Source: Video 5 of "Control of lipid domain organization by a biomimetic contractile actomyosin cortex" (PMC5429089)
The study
The authors rebuild a minimal actin cortex without cells. Biotinylated rabbit skeletal muscle actin filaments are anchored through neutravidin to a biotinylated lipid in flat artificial membranes that separate into liquid-ordered (Lo) and liquid-disordered (Ld) phases. They test how actin binding and myosin activity relate to the lateral organization of the membrane.

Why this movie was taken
It is part of the experiments in which myosin filaments and ATP are added to the actin layer, here on a supported bilayer of DOPC:PSM:cholesterol (3:3:1). Top panel: the membrane dye DiD, which labels the Ld phase, so Lo domains appear dark. Middle: actin filaments labelled with Alexa-488-phalloidin. Bottom: merge, DiD red and actin green. TIRF microscopy, one image every 5 s, 500 time points, clock printed from 0 to 2495 s (about 41.6 min); the file repeats most frames. Scale bar 10 µm. The exact moment of myosin addition relative to 0 s is not stated.

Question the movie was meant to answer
What do the actin filaments and the lipid domains each do over time with myosin and ATP present, and are any changes in the two related?

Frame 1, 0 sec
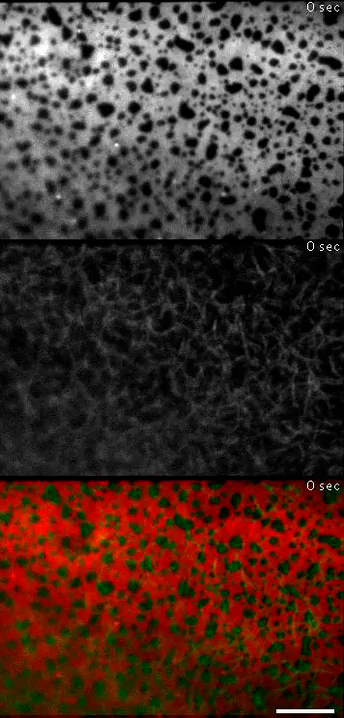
This is a stripped-down cell cortex: a fluid bilayer carrying a thin layer of stabilized actin filaments, tethered through neutravidin to biotinylated lipid. Saturated sphingomyelin packs with cholesterol into Lo domains, while unsaturated DOPC forms most of the surrounding Ld phase. Line tension at the phase boundary favours round, merging domains; filaments pinned to one phase can oppose this by stabilizing boundaries. Myosin filaments with ATP pull on actin, slide or bundle it, and can break it. The experiment asks whether that work reaches the lipids through the tethers.

At 0 s the membrane is already phase-separated: DiD marks a continuous Ld phase containing many separate Lo domains, mostly about 1–3 µm across and often irregular rather than circular, so line tension has not rounded or merged them all. Actin forms a sparse, faint mesh of short, curved strands with no dense foci, so no large-scale contraction is evident. It already favours Lo: actin signal is about twice as strong over Lo as over Ld, and some 85% of the brightest actin lies in Lo domains that cover about a third of the membrane. Strands cross Ld from one domain to the next, and the rounded gaps in the mesh lie mostly over Ld. The tethers therefore probably prefer Lo; in a related supported membrane, the biotinylated lipid's own phase preference decided which phase lined the filaments (PMC3957580). Myosin is unlabelled, so whether it is already acting cannot be told from one frame.

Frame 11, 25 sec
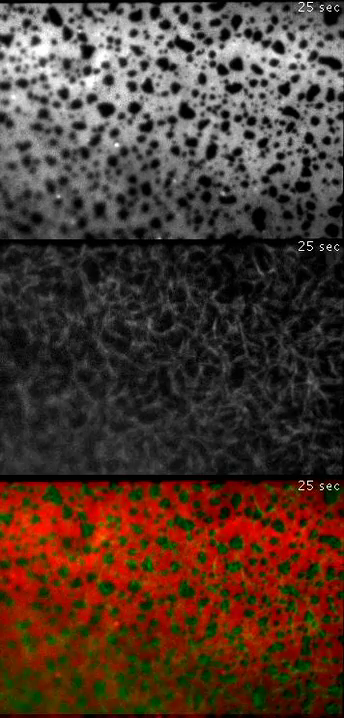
The actin layer and the lipid phases both hold their arrangement over these 25 s. The Lo domains stay in place with the same outlines, including the irregular ones, and I see no clear merging, even between close neighbours. Lipids within each phase probably still diffuse freely, but drag from the solid support, perhaps helped by tethered actin, would keep whole micrometre-sized domains from drifting together or rounding up quickly.

The same actin strands remain recognizable, with no directed sliding, bundling or foci. Any myosin already bound is therefore not yet producing visible contraction at this scale. Actin signal is somewhat stronger at the end, but it rises across the network and background together, mostly in the last 5 s. A focus or illumination change fits this as well as filaments settling closer to the membrane, so it is not yet evidence of recruitment. This interval gives a near-static baseline for later changes.

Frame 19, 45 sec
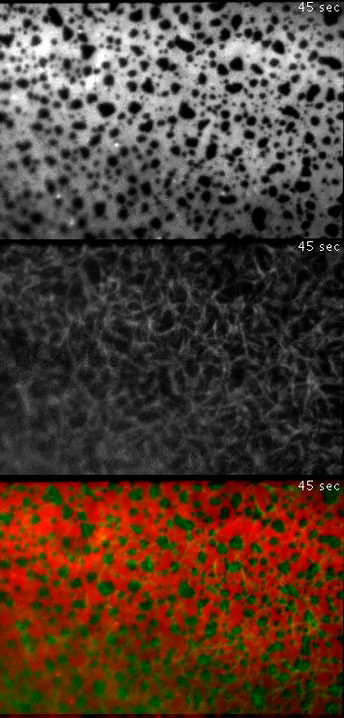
The system stays in its near-static state: neither the actin layer nor the lipid phases visibly reorganize over these 20 s. The Lo domains keep their positions and irregular outlines, and closely spaced neighbours remain separate, so domain coarsening is either arrested or much slower than this interval.

The filaments form the same curved mesh, and recognizable strands neither shorten, slide in a consistent direction nor gather into foci. Actin signal climbs a little further in the first 10 s, in strands and background alike, then levels off; without rearrangement this is not evidence of bundling. Either myosin has not yet engaged in sufficient numbers, or its forces are still balanced by the tethers and by drag from the membrane; with myosin unlabelled, these cannot be separated. The stability of both layers is compatible with actin holding the domain boundaries, but support drag alone could also do so. A test will come only when the actin moves.

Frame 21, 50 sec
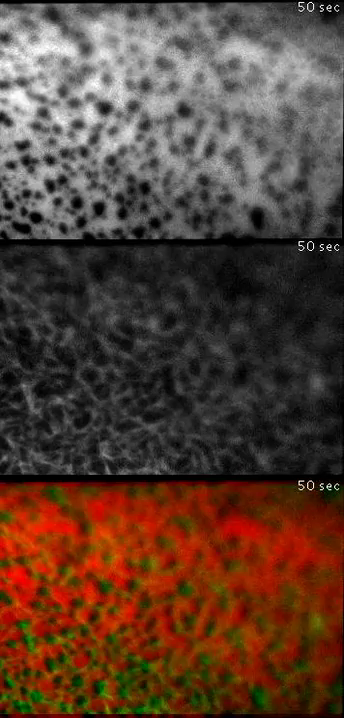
Neither the actin nor the lipid phases show a real reorganization in these 5 s. The Lo domains seem to fade and the mesh to dissolve across much of the membrane, but both layers blur together in one graded sweep while the opposite corner becomes sharper, which fits a focus or tilt disturbance rather than phase mixing or filament loss. Several larger Lo domains can still be matched to their earlier positions, so the phase pattern has not melted or drifted.

Where the membrane is in focus, Lo domains remain separate and actin forms a fine mesh of strands curving around rounded gaps, without dense foci. That mesh was hazy there before, so its new clarity is not evidence of recruitment or bundling. The jolt could come from adding solution, possibly the myosin, but the frames cannot confirm this. Contraction in the blurred region cannot be judged until focus returns.

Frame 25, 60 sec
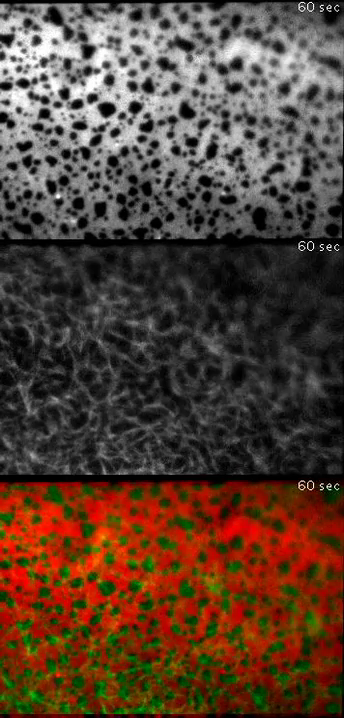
The membrane kept its phase pattern through the disturbance: as focus returns, the same Lo domains reappear in the same places, including bean-shaped and angular ones that line tension has not rounded. Close neighbours remain separate. This supports the earlier reading that the fading was optical, since remixed lipids would be unlikely to separate again into the same outlines within 5 s. The many tiny Lo domains between the larger ones were probably hidden by blur rather than newly nucleated.

The actin layer also survived as a connected mesh, sharpening over most of the membrane between 55 and 60 s, as DiD finishes its own recovery there. Its strands curve around rounded gaps as before, and I see no foci, consistent sliding or clearing that would indicate contraction. The stronger actin signal therefore fits refocusing better than recruitment or bundling. One side remains hazy, so actin there cannot yet be judged. If myosin was added during the jolt, it has not visibly reorganized either layer.

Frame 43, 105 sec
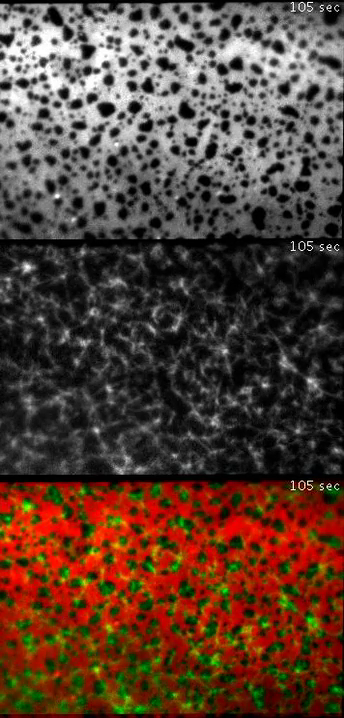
The actin layer has begun to contract, the first change here that looks like myosin at work. From about 65 s strands start to shift between images although the membrane picture is steady; around 70–75 s the mesh is still made of long, curved, interlinked strands. By about 90 s many have gathered into short, thick segments and bright knots, and by 105 s the knots are stronger, with darker actin-poor gaps between them. Refocusing still adds some sharpness, but it cannot explain strands disappearing while neighbouring spots brighten. Myosin filaments are probably pulling filaments together, and perhaps buckling and breaking them, as single myosin filaments do on membrane-bound actin at low ATP (PMC3545444). Contraction is local, with many small clusters rather than one inward flow, as expected if tethers and weak connectivity limit how far force travels. An onset soon after the jolt makes myosin addition then more plausible, though unproven.

The Lo domains have not followed: recognizable ones keep their places and irregular outlines. Actin instead partly slips off them, with the share of the brightest actin lying over Lo falling from nearly nine-tenths at 60 s to under two-thirds. Tethers therefore probably slide within Lo or cross its edge more easily than whole domains move against support drag. Persistence of these shapes despite a rearranging mesh weakens the idea that intact actin alone holds them, at least on this timescale.

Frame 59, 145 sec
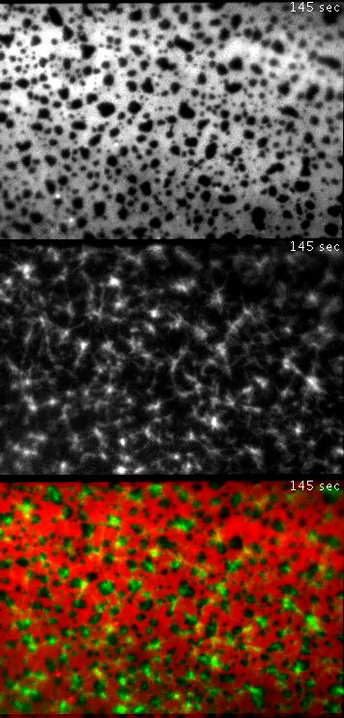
The actin layer keeps contracting, passing from a connected mesh towards separate clusters, some star-shaped with strands radiating from a bright core. A ring of actin intact at 105 s opens by about 120–125 s and becomes arcs and clumps. Nearby, strands straighten and converge on a node as if under tension. One long strand running from that node is still visible at 130 s but largely gone by 140 s, when a compact focus has appeared close to it. Myosin is probably reeling filaments into these clusters and snapping or detaching links between them. The widening actin-poor gaps fit redistribution, although the hazy side also regains focus by 145 s, which exaggerates the change there.

The Lo domains still keep their positions and irregular outlines, with no clear merging. About a minute of actin rearrangement has therefore not visibly moved them. About two-thirds of the brightest actin now lies over Lo, less than before contraction, so some of the pulling force is probably lost as actin slips across domain boundaries, and the rest is too weak to overcome support drag. Any slower lipid response remains open.

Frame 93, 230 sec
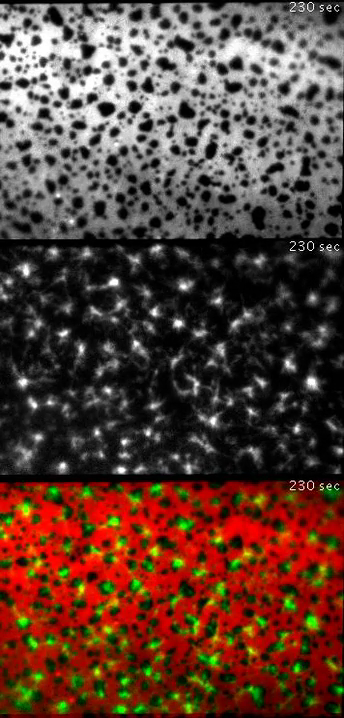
The actin layer completes most of its visible collapse by about 190 s, then nearly stalls. The long, thin strands still linking clusters at 145–170 s disappear or shorten into isolated foci by 190 s, and from then to 230 s the foci mostly keep their positions. Once the links are gone, myosin probably has little left to pull on beyond each cluster, so contraction becomes self-limiting. Collapse is uneven: a curved strand and a patch of loose mesh persist, perhaps because they are better tethered or carry less myosin.

The Lo domains still show no clear movement or rounding; at most, small neighbours crowded beneath one cluster press together. About 70% of the bright foci lie over Lo domains, which cover a third of the membrane, though others lie over Ld. Collapse has thus kept the actin's initial bias towards Lo without confining it there, as expected if Lo-preferring tethers act as slow anchors that strong pulling can shift. Overlap alone does not prove tethering, and so far the lipids have largely kept their arrangement while actin reorganized.

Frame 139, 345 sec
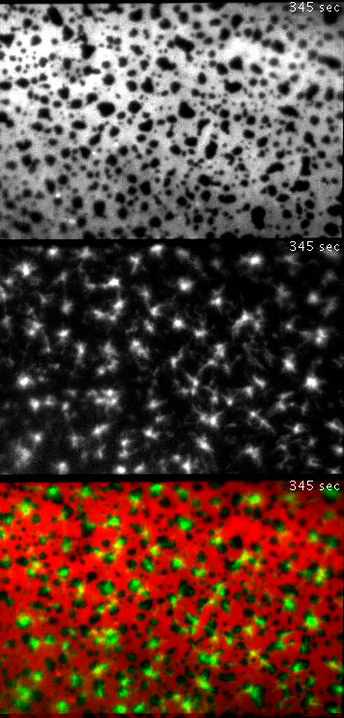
The actin layer has moved from fast collapse to slow, local remodelling, in which links between clusters break and new ones form. The curved strand left at 230 s thins and parts by about 290 s, its remnants staying with the clusters at its ends. By 310–325 s one of these clusters is joined to a different neighbour by a new arched strand, still present at 345 s. Two looser patches of mesh also gather into brighter nodes. Myosin is probably still pulling, with loose filament ends being recaptured by nearby clusters. This corrects my view that lost links leave myosin with little to pull on beyond each cluster: contraction slowed, but connections can be remade.

The lipid pattern now shows its first clear fusion: a large wedge-shaped Lo domain beside a bright cluster joins the small domain above it between about 260 and 345 s, and the product stays pointed instead of rounding. Other domains keep their places and outlines, so the lipids respond locally and well after the fast collapse. Most bright foci keep their positions, about two-thirds of them over Lo domains, as if anchored or balanced between neighbours.

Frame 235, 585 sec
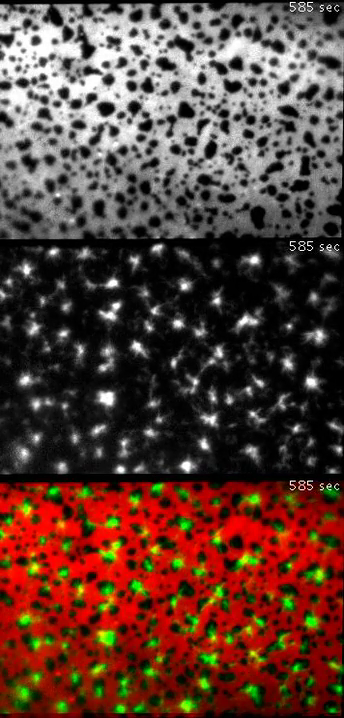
The actin layer is settling into a nearly fixed array of clusters, with what contraction remains happening mostly within them. The clearest case is a loose group of neighbouring foci that draws together from 345 s, forms one compact bright mass by about 425–465 s, then barely changes to 585 s. A nearby pair also tightens. Patches of faint mesh thin out over the same period, their filaments probably pulled into clusters or detached, though bleaching could add to the dimming. The arched link is thinner but still spans its two clusters at 585 s, so a connection can persist for minutes without drawing its ends together.

The Lo domains are now being reshaped where actin clusters sit, although most keep their places. Four small domains crowded beneath one cluster lose the gaps between them, a domain beside another cluster extends a short tail towards its neighbour, and two domains flanking a third cluster begin to bridge. Lo coverage under the clusters rises from about 63% to 68%, while membrane far from actin is unchanged. Lipids therefore do respond to condensed actin, but over minutes. Dense Lo-preferring tethers probably gather Lo lipid beneath each cluster, with contraction drawing neighbouring edges together.

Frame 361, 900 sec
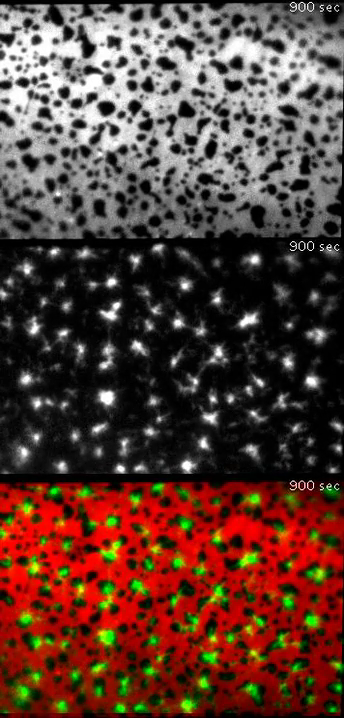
The actin layer is now close to arrest. Over these five minutes its clusters keep their places, and the remaining contraction mostly shortens their arms. Fuzzy outgrowths shrink towards their cores, an elongated cluster in the actin-rich half becomes smoother and more compact, and loose mesh between clusters thins further. A few thin strands still join clusters, including one crossing Ld membrane that is easiest to see from about 740 s, yet its ends do not approach. Links are probably too sparse, or their tension too well balanced by anchoring, to move clusters; depleted ATP would look the same, and bleaching may add to the dimming.

The Lo domains meanwhile keep fusing around these still clusters. The four crowded domains become one block by about 740 s. The tail beside another cluster reaches its neighbour through a narrow neck at about 700–820 s, a domain under a third fuses with a small one beside it, and an arch of Lo grows beneath a cluster between two domains. Lo coverage under clusters rises from about 68% to 72%. Most domains still stay put, typically shifting only about 0.1 µm since 105 s, so joining comes from local growth and stretching at their edges rather than whole domains being hauled together. The products stay bent or necked, so line tension is being resisted.

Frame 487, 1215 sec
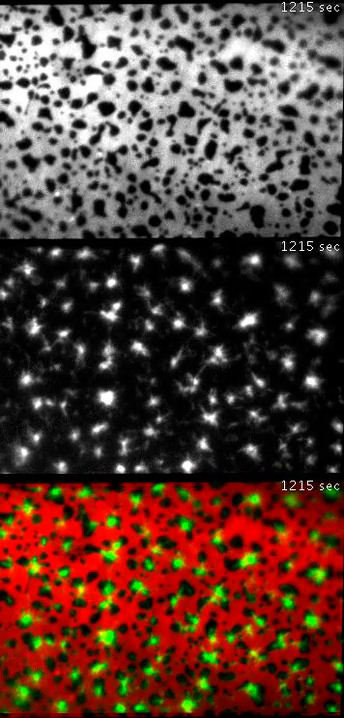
The actin layer is now essentially arrested: over these five minutes its clusters keep their places, shapes and most of their short arms, with no new collapse or merging. Thin links still span some neighbouring clusters, including the strand between two clusters near the centre, without drawing their ends together. Myosin may still be holding a balanced tension, or ATP may have run low, leaving motors locked on actin as rigor crosslinks. Both would preserve this pattern, and unlabelled myosin leaves them unresolved. The slight further loss of faint actin between clusters could be bleaching.

The lipid pattern changes more slowly than before but has not stopped. One close pair of Lo domains, touching since early in the movie, fuses between about 1000 and 1100 s, a necked pair near a large cluster thickens its connection, and Lo coverage under clusters creeps from about 72% to 75%. Domains bridged earlier stay bent instead of rounding. Because this continues while actin is still, ongoing pulling is not needed for it: attraction of Lo lipid to fixed, tether-rich clusters, or ordinary slow coarsening, could drive it. Since the continuous mesh is long gone, support drag or pinning, with clusters holding some boundaries locally, probably prevents rounding.

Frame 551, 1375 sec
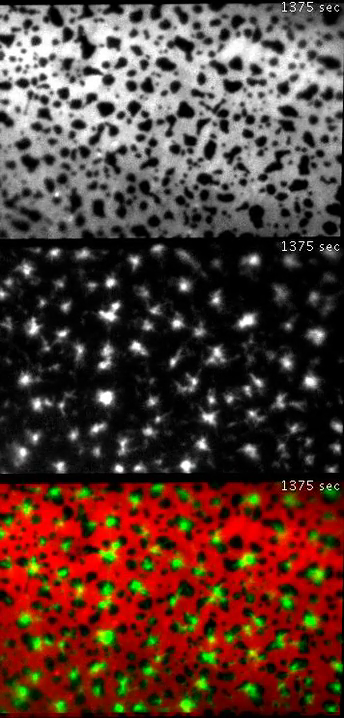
Both layers are nearly still over these 160 s. The actin clusters keep their spacing, cores and most short arms, and a few thin strands still join neighbours without drawing them together. Any myosin tension that remains is therefore balanced, or the motors have stopped. A very slight common displacement of both layers fits stage drift, so it is not actin dragging lipid.

The Lo domains keep their outlines too; at most, the gap between Lo arms and a domain at the star-shaped cluster near the centre narrows slightly. Domains that joined earlier neither separate again nor round up. Elongated or angular domains with no obvious actin cluster on them hold their shape as well as those under bright foci. This favours support drag or pinning as the general brake on rounding, although sparse filaments too dim to see could remain. About four-fifths of the bright foci sit over Lo, compatible with stable anchoring there, but with both layers still, this interval cannot show which one positions the other.

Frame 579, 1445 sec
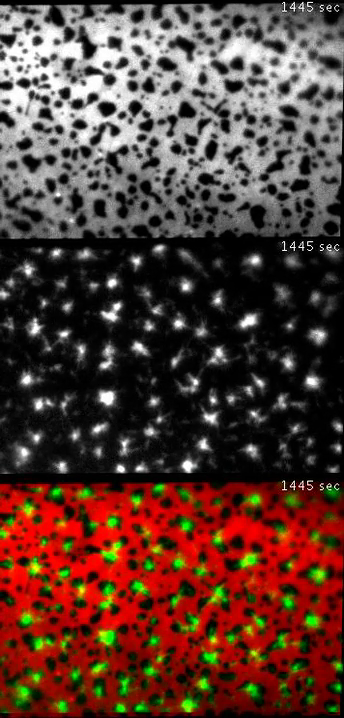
Neither layer visibly reorganizes over these 70 s. The actin clusters keep their spacing, bright cores and star-like arms, and faint strands still reach between some neighbours near the centre without shortening. Arms that look slightly crisper at 1445 s have not grown or been pulled in. Balanced myosin tension and motors stalled by falling ATP still fit equally well.

The Lo domains keep their irregular outlines, with no new fusion or rounding that stands out over so short a time. Both layers shift slightly by the same amount and in the same direction, as stage drift would produce. No cluster moves relative to the domain beneath it, so the overlap of most foci with Lo domains is stable, as anchoring there would predict. Without relative motion, this interval adds no new test of how firmly actin is attached to Lo lipids.

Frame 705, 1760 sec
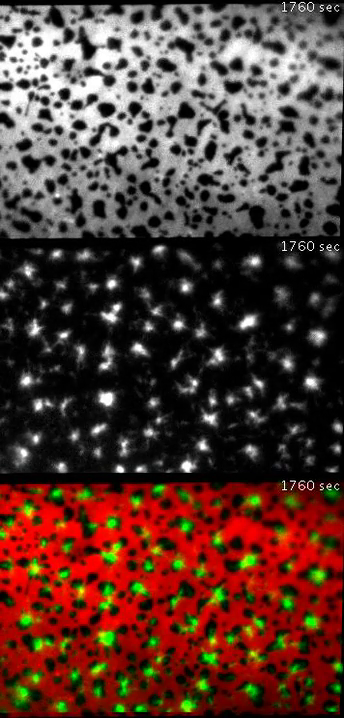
The actin layer stays arrested for another five minutes: its clusters keep their spacing, bright cores and most short arms. Slight dimming of the finest arms and strands is no more than bleaching or a small focus change could produce. The Lo domains mostly keep their positions, but local filling-in continues. A necked pair near the largest cluster broadens into a single irregular domain, and a domain beneath the star-shaped cluster near the centre grows towards it. Lo lipid is thus still being gathered at a few sites while actin is motionless, which fits slow growth around fixed clusters better than continued dragging.

The clusters' immobility does not depend simply on lying over Lo. Several sit over Ld or straddle a boundary, and these stay as still as those over Lo domains, neither wandering through the more fluid phase nor sliding into a neighbouring domain. Each cluster probably holds many tethers whose combined drag is large, or sticks to the support through membrane defects; remaining links may also help. Lo domains may favour attachment, but they are not required to hold a cluster. Whether myosin is still under balanced tension or has run short of ATP remains unresolved.

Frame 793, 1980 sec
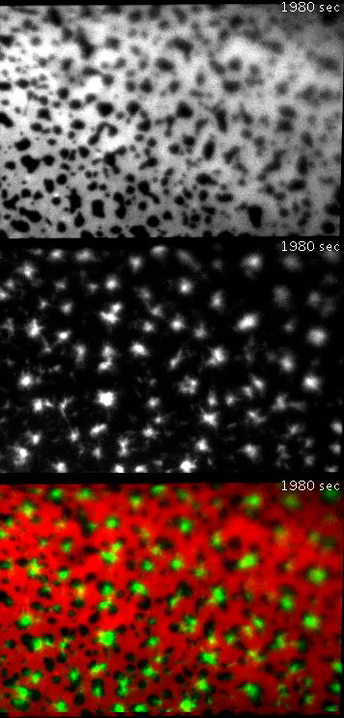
The actin array is not wholly inert: near the centre, the thin strand that has spanned two clusters for many minutes parts at about 1920–1930 s. Its remnant stays with one cluster, and over the next 50 s or so the arms of the other curl inwards, turning an open hook into a compact ring. The link was therefore probably carrying tension that held the hook open. Either myosin or stored elastic strain in rigor-locked filaments could close it once released. Elsewhere the clusters keep their spacing and cores, and I see none merging, splitting or leaving the domain beneath it.

The Lo domains hold their irregular outlines through 1940 s, with almost no change even around the released cluster. Their apparent softening at 1980 s is a graded focus loss, worst where the field was already hazy, rather than Lo lipids mixing into Ld. Where the membrane stays sharp, the same elongated, bent and angular domains persist. About half an hour after contraction began, the collapsed actin has not relaxed back into a mesh. Crosslinking within clusters probably keeps them compact, while support drag or pinning keeps the joined domains from rounding. Finer changes in the blurred region cannot be judged from this frame.

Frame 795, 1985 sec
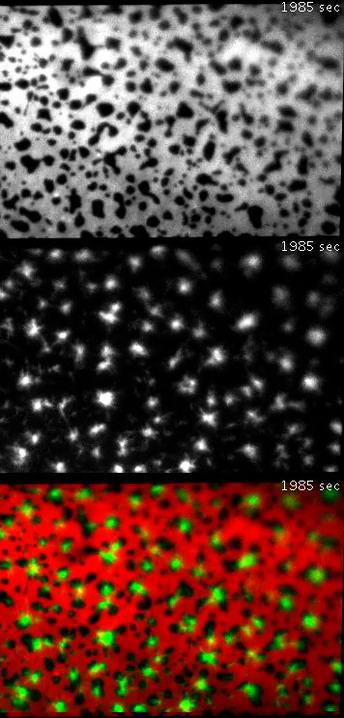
The membrane and actin have not reorganized in these 5 s. As DiD regains focus over much of the field, the Lo domains reappear sharply in the same places, with the same bent, elongated and angular outlines, and small domains are again visible between them. Demixing from a blended membrane would be unlikely to restore such particular shapes this quickly, so this supports the earlier reading that the softening at 1980 s was optical. The small domains were probably hidden by blur rather than newly formed.

The actin clusters keep their positions and cores, and their arms are if anything slightly softer, with no sign of pulling or release. With the boundaries clear again, many clusters still overlap or touch the same Lo domains, while others extend over Ld. The collapsed actin therefore still sits on the same locally joined lipid pattern. One side of the field stays hazy, so fine changes there remain unjudged.

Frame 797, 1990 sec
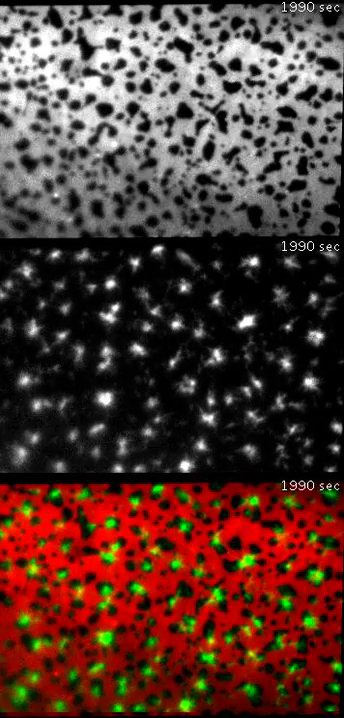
Neither the actin nor the lipid phases reorganize in these 5 s. The plane of focus tilts, so the part of the membrane that was hazy at 1985 s becomes sharp while the opposite corner softens in both DiD and actin.

That side can now be judged. Many of its Lo domains are separate, often angular or elongated, with small ones between them, and its actin forms compact, star-shaped clusters with short arms rather than surviving mesh. Contraction therefore ended in the same state there, over a lipid pattern that is likewise not rounded, and the smooth blobs seen before were blurred clusters.

In the softened corner, actin cores and larger Lo domains stay in place; the loss of fine arms and small domains there is optical, not retraction or lipid mixing.

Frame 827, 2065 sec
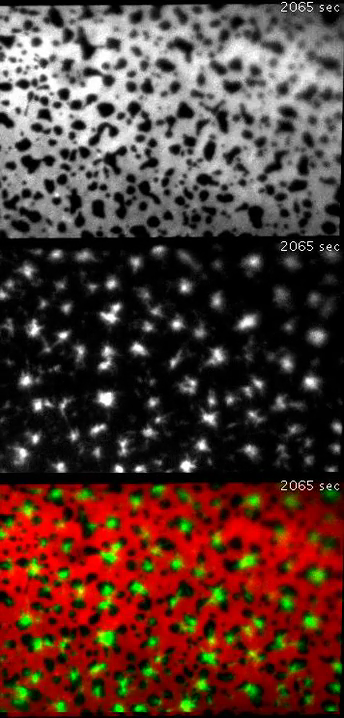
Neither the actin nor the lipid phases reorganize over these 75 s. The actin clusters hold their spacing and cores while the focal tilt reverses late, after about 2050 s: the corner that was soft at 1990 s sharpens, and the opposite one blurs in both layers.

In the newly sharp corner, Lo domains that looked like smooth blobs are again angular, elongated or dumbbell-shaped, with small ones between them. Actin clusters there regain short arms, and a few faint strands reach towards neighbours. This supports the earlier reading that their loss was optical, and it shows that some thin connections have outlasted the collapse without drawing clusters together.

With the two corners seen sharply in turn, the same late state appears in both: compact actin over Lo domains that have joined in places but not rounded. Balanced tension and stalled or rigor-locked myosin remain equally possible. The apparent rounding of clusters in the blurred corner is not renewed contraction.

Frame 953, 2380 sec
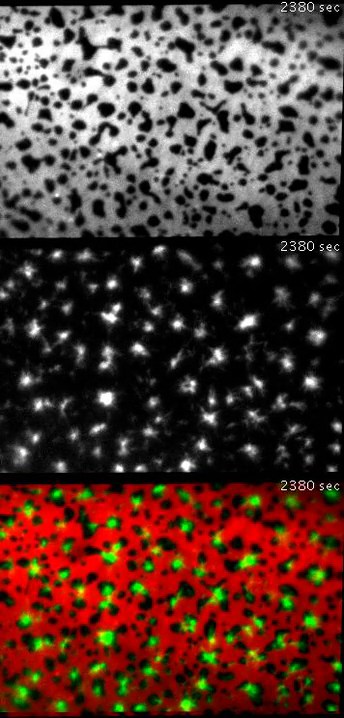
The collapsed actin stays arrested for another five minutes. Its clusters keep their spacing and bright cores, with none merging, splitting or leaving the domains they overlap. The corner that was blurred at 2065 s regains focus, mostly late in the interval. Its clusters again look ragged and short-armed, confirming that their rounding was optical. Elsewhere the finest arms fade slightly, no more than focus or bleaching could explain.

The lipids still creep. A thin Lo bridge darkens between the large wedge-shaped domain and the block made from four small domains, past a small actin cluster at the wedge's edge, and Lo coverage under clusters edges up to about 78%. The joined domains keep bent, branched and dumbbell shapes, including some with no bright cluster on them. Line tension should favour shortening such boundaries, so something still resists it long after the mesh collapsed. Support drag or pinning probably sets the slow pace, with clusters or dim residual filaments holding some boundaries locally. Because the clusters neither relax nor pull together, they are probably held by internal crosslinks and membrane anchoring. Whether myosin still bears tension or is locked in rigor remains unresolved.

